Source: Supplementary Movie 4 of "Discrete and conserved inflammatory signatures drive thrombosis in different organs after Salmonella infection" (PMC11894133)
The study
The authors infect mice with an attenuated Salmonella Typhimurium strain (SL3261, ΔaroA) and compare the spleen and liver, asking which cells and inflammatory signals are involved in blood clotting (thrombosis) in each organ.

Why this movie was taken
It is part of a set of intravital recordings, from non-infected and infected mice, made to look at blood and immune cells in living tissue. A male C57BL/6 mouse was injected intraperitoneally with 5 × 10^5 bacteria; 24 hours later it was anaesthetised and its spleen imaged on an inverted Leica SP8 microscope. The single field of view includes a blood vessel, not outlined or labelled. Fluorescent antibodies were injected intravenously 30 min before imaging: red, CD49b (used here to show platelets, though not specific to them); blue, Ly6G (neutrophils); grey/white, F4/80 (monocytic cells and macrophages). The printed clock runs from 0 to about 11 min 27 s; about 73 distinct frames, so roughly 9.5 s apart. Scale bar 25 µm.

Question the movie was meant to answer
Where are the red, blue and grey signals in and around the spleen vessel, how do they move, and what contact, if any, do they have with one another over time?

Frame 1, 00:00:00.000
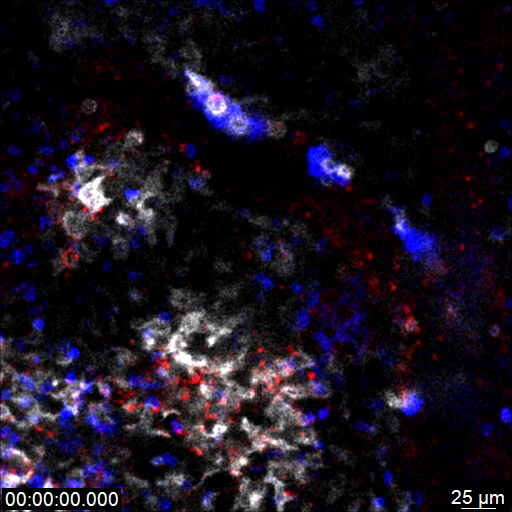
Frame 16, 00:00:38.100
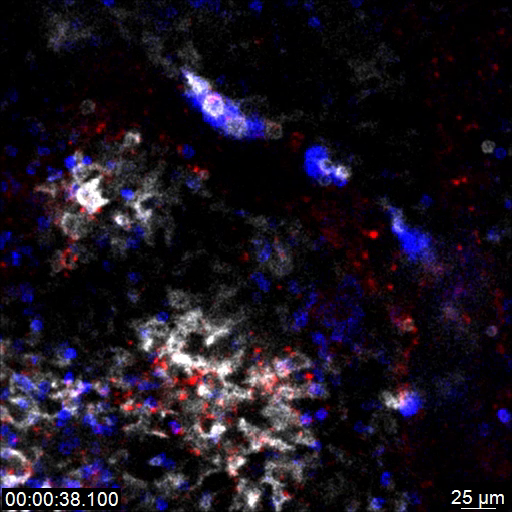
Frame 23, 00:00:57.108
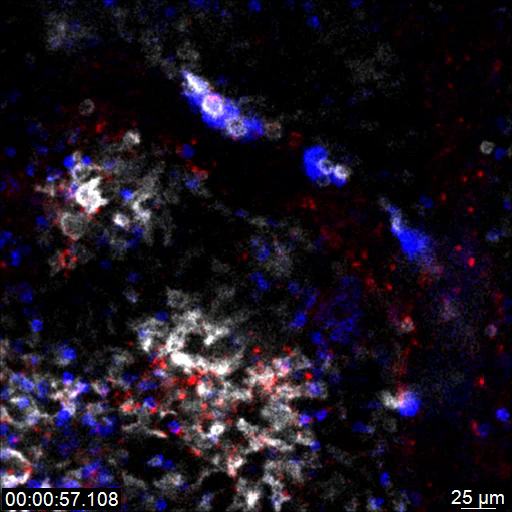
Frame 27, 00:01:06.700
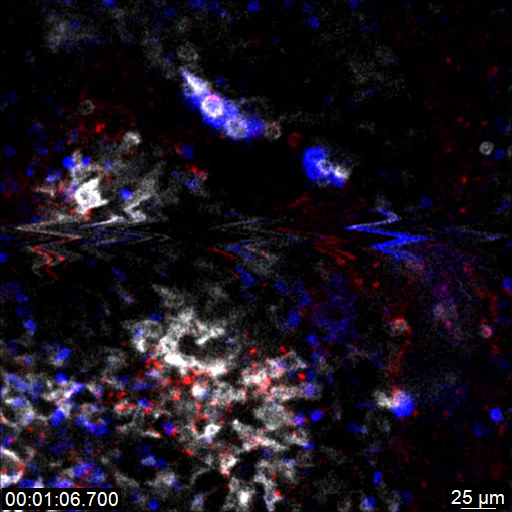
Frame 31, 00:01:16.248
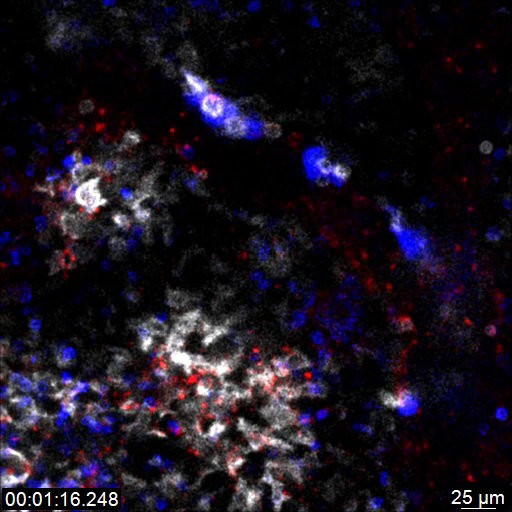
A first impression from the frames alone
CD49b+ specks repeatedly line up in a file linking two leukocyte clusters. Specks along this strand change, yet the line itself keeps being occupied, and at several times (5:52, 8:44, 11:27) it reaches up toward the third mass. A persistent track with exchanging particles suggests a sticky linear substrate, such as platelet-decorated VWF or fibrin or an activated strip of endothelium, rather than one fixed aggregate. The track could be where later clusters extend, but that is a guess. A narrow vessel seen edge-on would look similar.

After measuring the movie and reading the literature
Stuck platelets line one wall of spleen vessel
In an infected mouse spleen, a thin row of platelet-like specks that looks like a thread between two white-cell clumps is most likely a set of sites along one side wall of a wide vessel that stay occupied for minutes while blood flows past.

The first reader saw red specks in a file between the third neutrophil mass and a small three-way cluster, thought they exchange while the line stays, and proposed a sticky linear substrate such as a VWF or fibrin string or activated endothelium.

The question cannot be closed from this movie: there is no endothelial, VWF or fibrin stain, and at 9.5 s per frame a speck that stays cannot be told from one replaced at the same site.

The line itself is real. After registration, a CD49b ridge about 110 um long stays in place, and none of 351 best-fit paths elsewhere in the vessel matches it. Its sites are rarely empty: in ten bead sites over 64 frames, 4 of 640 readings fall below 40% of the site median. That argues against a capillary carrying ordinary flow. Exchange is less clear. Only 4 of 442 on-line detections were single-frame, but an injection test shows that the detector recognises just 36% of such events on the crowded line, against 85% in the lumen. Half of the linked tracks are also single-frame (16 of 33), one site faded and one brightened 3.7-fold, and the brightness profile at the end correlates only 0.48 with the start. So occupied sites with some turnover is the safe description. The link to the third mass is patchy, 9-40% filled.

The flow gives the setting. One-frame specks fill a wide straight vessel to the right of the lower strand and are nearly absent on its left. The far edge and the branch edge carry persistent specks too. The likeliest reading is platelets held on a vessel wall seen in section, with both clusters lying on that wall. Movie 2 has both edges of one vessel lined over 91-97% of their length, and Movie 6 shows beaded GPIb lines by eye: 2 of 3 infected spleen movies. Non-infected Movie 1 has a weaker broken strip (28%), so infection specificity is not shown.

The cause is untested. The paper's Fig. 6B shows CD41 platelets along a CD31-stained spleen vessel wall at 4 h, when its text reports CD62E not detected, so E-selectin should not be assumed to hold them. A free string remains possible only for the top 25 um near the branch mouth, where flow residuals lie on both sides.

Figs 2E and 6B thus already display platelet-lined walls, although the passages read do not describe them. Platelet adhesion to endothelium and bridges between neutrophils were reported after LPS with the same antibody (PMC3176312). What is left as new is a time course in one vessel: a modest new case of a known behaviour.

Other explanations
(a) Free platelet-decorated VWF or fibrin string for the main strand, about 8%. For: beaded look; upper end points to the mass across the branch mouth; bead jitter is larger than in parenchyma (median step 1.35 vs 0.76 px), a result against a rigid wall row, though these beads are dimmer, crowded and beside flow. Against: follows the lumen edge; positional SD about 0.4-2.8 px, without large flutter. VWF or fibrin lying flat on the wall is part of the main reading and cannot be separated from direct adhesion. (b) Narrow capillary with ordinary flow, about 3%. Against: sites almost never empty (4 of 640). The one-frame test alone is weaker than it looked (36% sensitivity on the strand). (c) CD49b on endothelial or perivascular cells as the main source, about 9%. For: diffuse red between specks, CD49b not platelet-specific, edge strip in non-infected Movie 1, persistence itself. Against: punctate, one site brightens, GPIb lines in Movie 6, CD41 on walls in Fig. 6B. (d) Noise, drift or bleed-through, under 2%: 0 of 351 null paths match; red exceeds green and blue at y280-295.

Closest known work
Nearest opened: PMC3176312 (passages), intravital anti-CD49b (HMa2). After LPS, platelets adhere to neutrophils and Kupffer cells and significantly more to sinusoidal endothelium; aggregates 'spanning between two proximal neutrophils' are described; in brain venules a few adhere to endothelium. Same: label, held platelets, bridging between leukocytes. Differs: LPS, liver and brain, no long wall row. PMC11894133 (source, opened): Figs 2E and 6B already display platelet marker along infected spleen vessel walls. PMC4876317 (opened in passages): platelet-decorated VWF strings in FeCl3-treated mesenteric venules, cleaved rapidly by ADAMTS13; same beaded line, different trigger, VWF is identified there. PMC10380474 (search abstract only): ADAMTS13 in endotoxaemia. What is left as new: only the time course, i.e. that wall sites in one Salmonella-infected spleen vessel stay occupied over about 11 min under flow, with one brightening.

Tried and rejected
Drift and torn frames: registered or excluded, line unchanged. Chance alignment: 0 of 351 null paths match. Ordinary capillary flow: rejected by site occupancy. One-frame-event test: kept but downgraded, since injected events on the strand are recognised in 36% against 85% in the lumen. Exchange at fixed sites: not rejected; frame interval too long. Flutter: jitter higher than in parenchyma, not decisive. First/last profile match: does not show a fixed brightness pattern (0.48, exceeded by some shifts). Infection specificity: undecided; Movie 1 lasts only about 16 s, has partly blank late frames and some edge signal. Dwell in Movie 6: not measurable, registration unreliable with motion of tens of pixels.

